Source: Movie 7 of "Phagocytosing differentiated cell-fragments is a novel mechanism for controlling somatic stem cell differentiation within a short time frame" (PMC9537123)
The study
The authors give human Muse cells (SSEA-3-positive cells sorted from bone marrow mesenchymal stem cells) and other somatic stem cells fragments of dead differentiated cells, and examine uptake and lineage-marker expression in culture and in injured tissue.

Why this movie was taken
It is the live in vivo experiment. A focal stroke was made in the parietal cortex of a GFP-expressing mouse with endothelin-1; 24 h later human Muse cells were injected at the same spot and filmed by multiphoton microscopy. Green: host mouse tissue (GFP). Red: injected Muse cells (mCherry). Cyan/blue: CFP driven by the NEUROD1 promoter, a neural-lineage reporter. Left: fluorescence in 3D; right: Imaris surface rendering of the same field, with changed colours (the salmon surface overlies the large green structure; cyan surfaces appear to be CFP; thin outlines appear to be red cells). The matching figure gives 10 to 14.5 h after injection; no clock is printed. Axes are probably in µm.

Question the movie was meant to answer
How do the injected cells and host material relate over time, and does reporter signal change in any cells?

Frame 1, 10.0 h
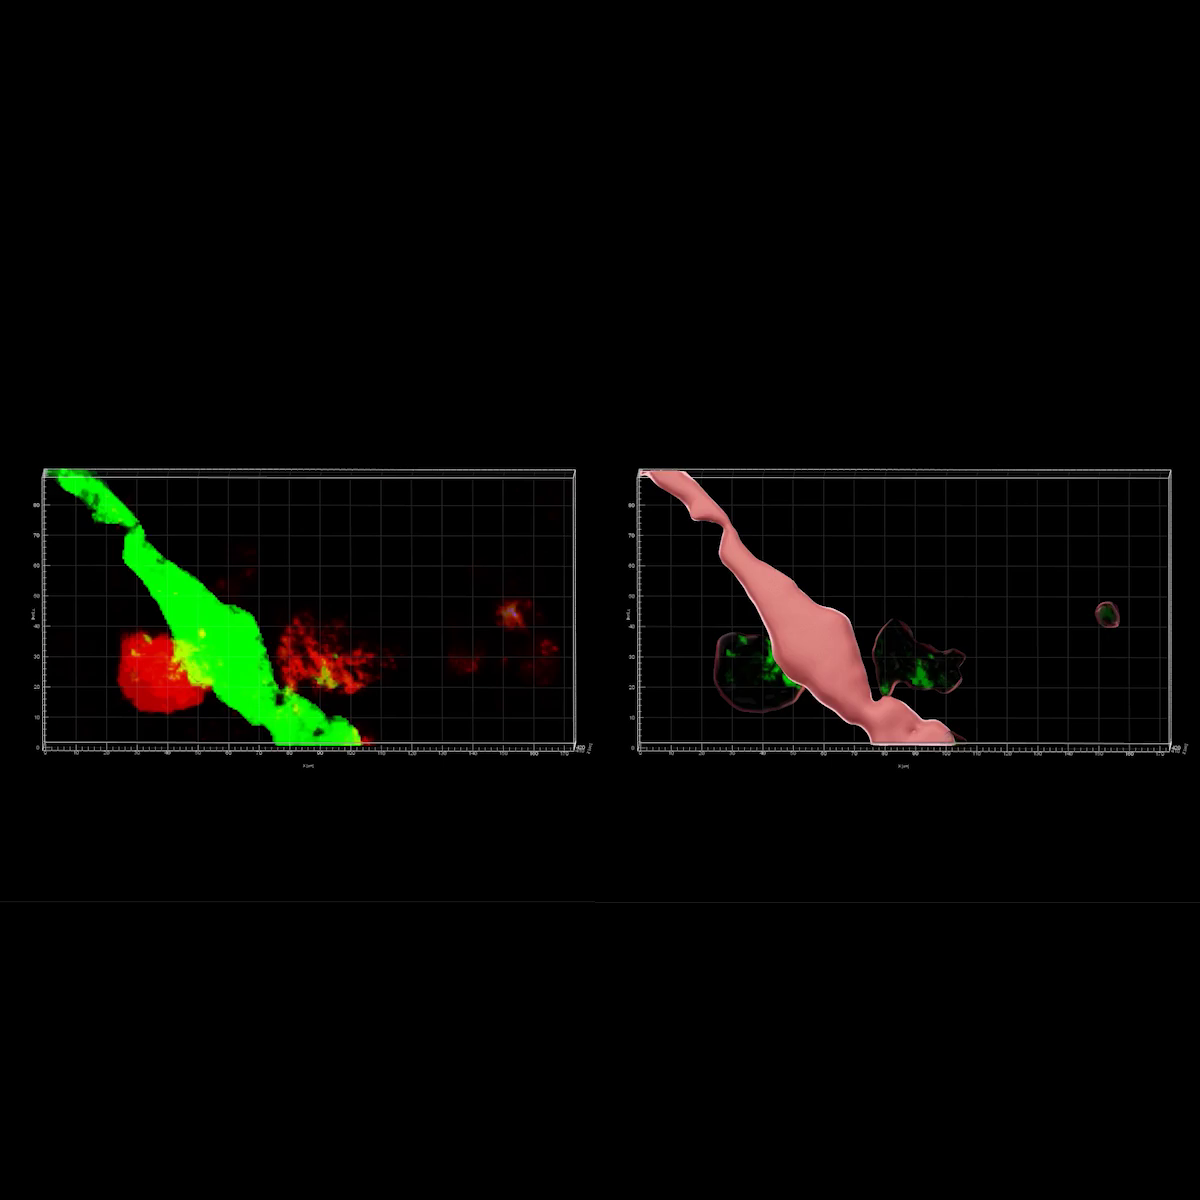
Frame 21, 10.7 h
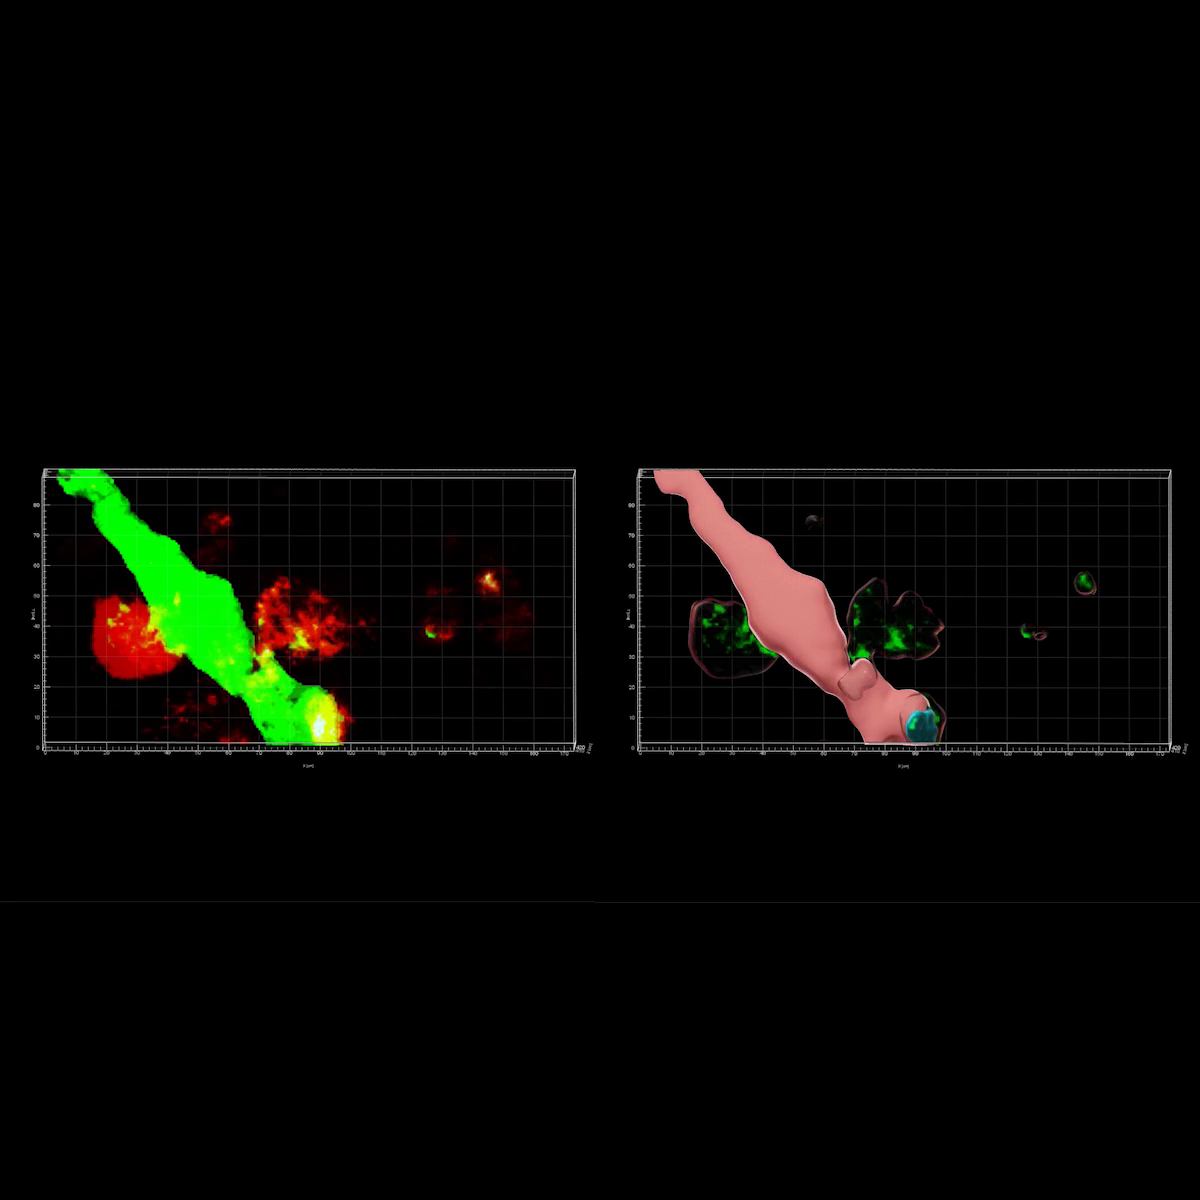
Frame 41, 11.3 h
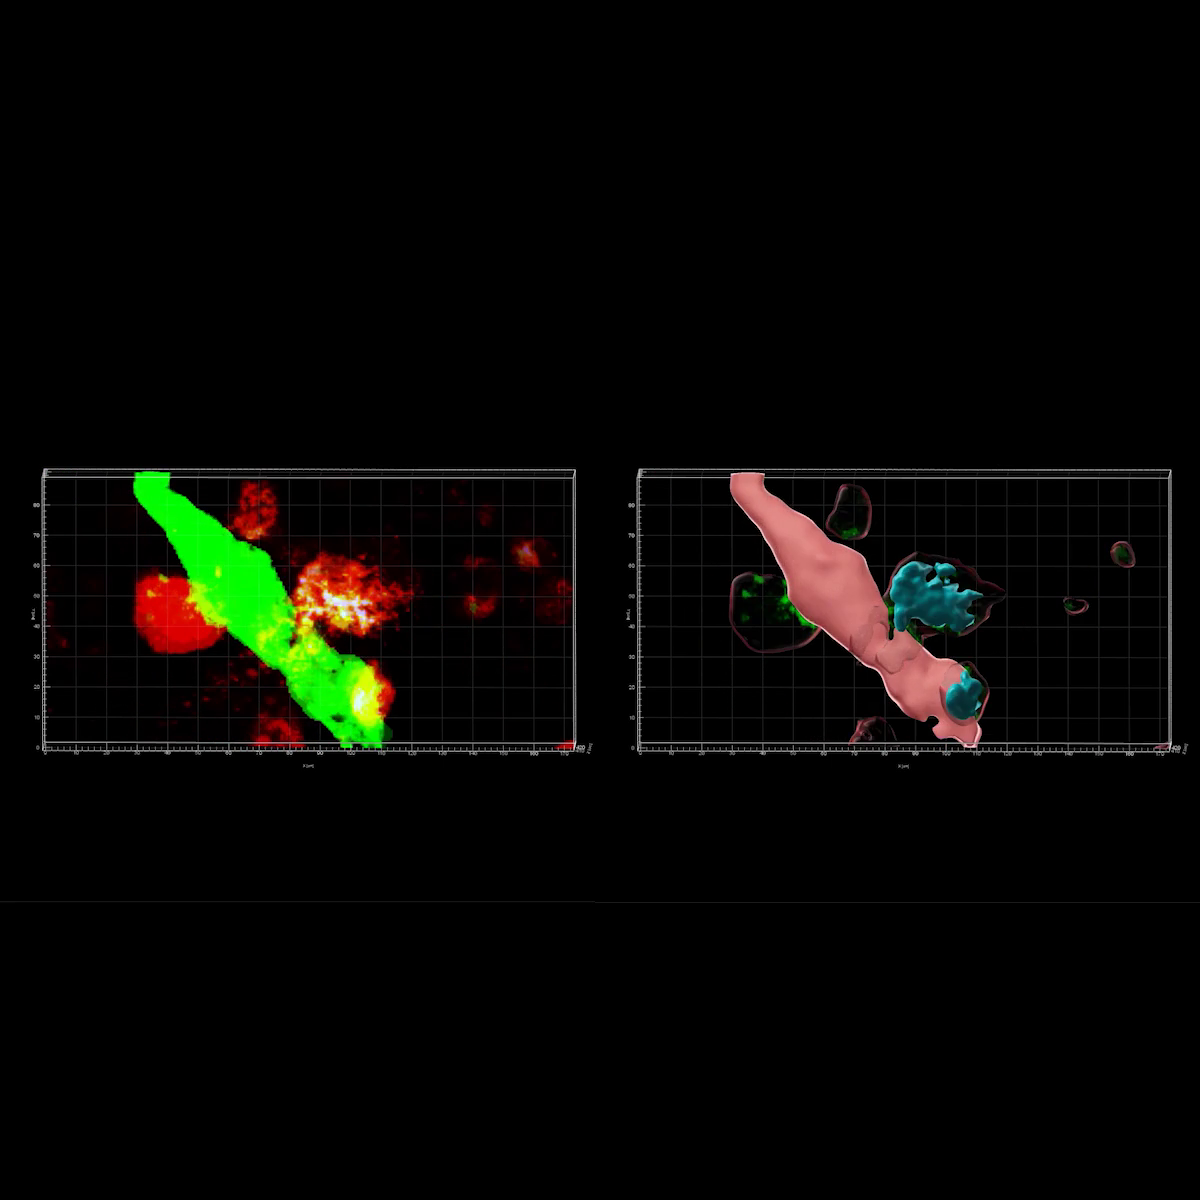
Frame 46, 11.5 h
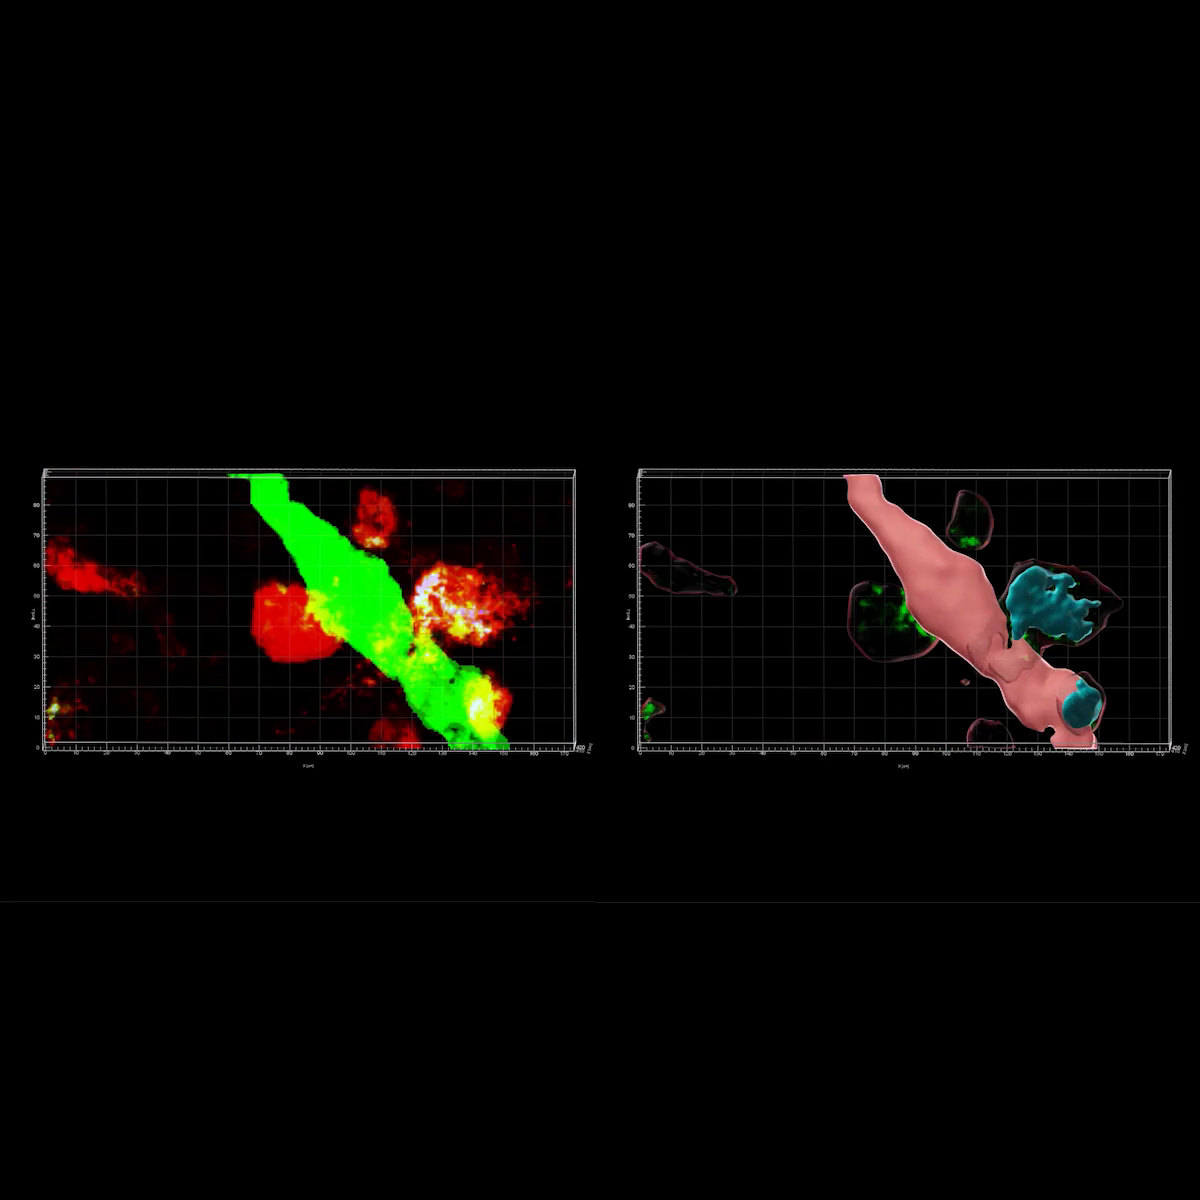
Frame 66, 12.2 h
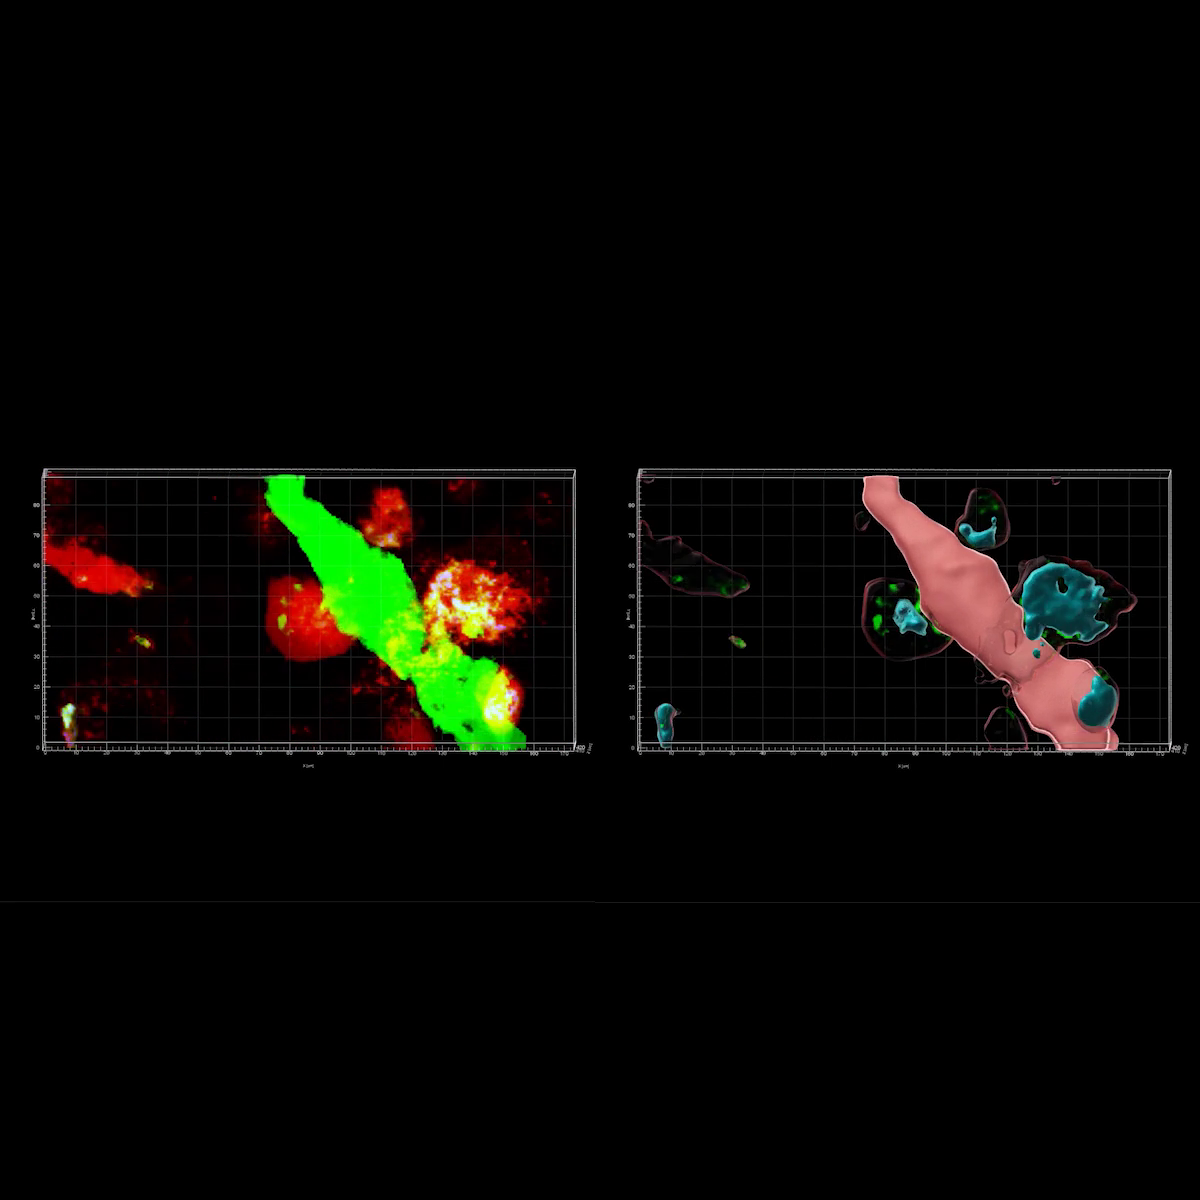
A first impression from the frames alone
CFP appears in parts of the ragged cell that have mCherry but little GFP. The frames show lilac pixels (CFP with mCherry, little GFP) at this cell's outer tip at 11.0 h and along its margin at 11.3 h, beside white pixels that carry all three signals. Broad-band autofluorescence or GFP bleed-through should track GFP, so CFP without GFP is the best sign of genuine reporter protein in the movie, stronger than the cell's total CFP area. The signal forms strands and patches that follow the patchy mCherry, which would fit thin cytoplasm around vacuoles (inference). The rise is fast for transcription, translation and maturation to begin within it, so CFP probably accumulated earlier below threshold. The rise also overlaps a large field shift and probable depth change, which could exaggerate its speed.

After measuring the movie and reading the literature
Lilac pixels are GFP-rich, not CFP alone
In the one ragged injected cell, the lilac pixels are real but only 35 of 2,851 of them are low in green, so they do not show reporter signal free of host GFP.

The decisive tests of CFP identity, a reporter-free Muse cell and unmixed raw stacks, are not available. What can be tested is the colour claim, in one cell of one movie, and it fails.

The injected cell sits in green tissue, so reporter signal without GFP would be valuable. Lilac pixels do exist, at the outer tip at 11.0 h, in the central strand at 11.3 h and at the upper-left margin by 11.5 h. But they are green-rich: greener than the cell median at 22 of 22 timepoints and than red-matched pixels at 21 of 22. Only 35 of 2851 have green below 60. The same test finds 428 of 1821 such pixels in the fragments at lower left, so it can see the pattern when it is there. The eye took a colour balance, blue and red above green, for an absence of green.

Some measurements go the other way. At frame 38, 6 of 14 lilac pixels are low in green. Moving the lilac pattern around the cell gives overlapping green values at 11.0 h and at several later timepoints, though not at 11.3 or 11.5 h. Lilac is also not mere flicker: it persists nearly as well as the brightest blue and far better than chance, and the channels are locally aligned. I therefore withdraw flicker and misregistration as causes in this cell.

The claim that blue follows mCherry is not shown. Red is near its ceiling in half the cell, and blue correlates more with green, weakly with either where red is unsaturated.

Elsewhere, a speck that the authors mark as CFP-negative shows 22 lilac pixels at 10.0 h, and a fragment cluster changes colour between timepoints with flat, switching green. These limit what lilac can mean in this rendering; masking or projection as the reason is inference.

The onset of blue is visible and local. Simple GFP bleed is unlikely, since the saturated tube has almost none and early bright green was mostly blue-free, although only 17-26% was from 11.3 h on. Red and green rise too during the field shift. Real CFP, or autofluorescence of a damaged or phagocytic cell, both remain possible.

The paper already claims this onset. Its sham, known to me only from the legend, lacks Muse cells and cannot test their autofluorescence. Blue-green mixing is a known multiphoton hazard. Nothing new remains.

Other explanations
Identity of the blue signal (undecided; no test available):
1) Genuine NEUROD1p-CFP, possibly also detected in the green channel (~50%). For: blue rises locally, with tube and round cell near zero; lilac is spatially persistent and co-registered; sham stated clean. Against: no reporter-free Muse or single-label control; blue also in mCherry-poor fragments, up to 311 of 965 pixels with R<100. The lilac colour adds no test of it.
2) Autofluorescence of dying or phagocytic cells or ingested debris (~35%). For: blue and green coincide; a no-cell sham cannot test injected cells. Against: sham; early bright green without blue.
3) GFP bleed into blue alone (~5%). Against: tube B 2.2-2.5; 80-90% of bright green pixels are blue-free at 10.8-11.0 h. For: this falls to 17-26% from 11.3 h.
4) Depth change accounts for the whole blue rise (~10%). For: all channels rise. Against: tube-end body steady over the rise.
Cause of lilac: misregistration or movement (~5%). Against: local G-B offset zero in 5 of 6 timepoints. Sub-pixel or depth mismatch is not excluded.

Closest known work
Nearest: PMC9537123 (opened, source): same cell, same CFP-onset claim; it does not argue from CFP without GFP, and nothing new is left once that reading fails. PMC6886781 (opened, passages): blue/green mixing and false positives are a known problem in multiphoton imaging; same hazard, different tissue. PMC3265176 (opened, passages): phagocytes fed outer segments gain autofluorescence over 4 days at 533 and 585 nm; slower and not the CFP band. PMC4059690 (opened, passages): multi-colour lineage reporters in transplanted neural progenitors; no live phagocytosis in passages read. PMC11165166 (opened, passages): Muse review repeating the general claim. PMC11983611 (not opened, abstract only): similar review.

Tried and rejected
My own earlier argument that lilac positions flicker in the ragged cell: withdrawn after a size-matched control (0.16 against 0.19; random 0.032). Misregistration: not found, whole-cell or local. GFP bleed as the whole signal: against tube and early green areas, but bright green becomes mostly blue-bearing after 11.3 h. Field-wide gain change: tube-end body and round cell steady over the rise. Codec speckle: not the 11.0 and 11.3-11.5 h groups; frame 38 group mostly lost on smoothing. Flat green levels in the ragged cell: not shown. Shift null: mixed. First ROI tracking drifted; the cell was re-segmented and outlines inspected, and early boxes clip it. Gradient-flatness test uninformative. Fig. S14A not viewable.

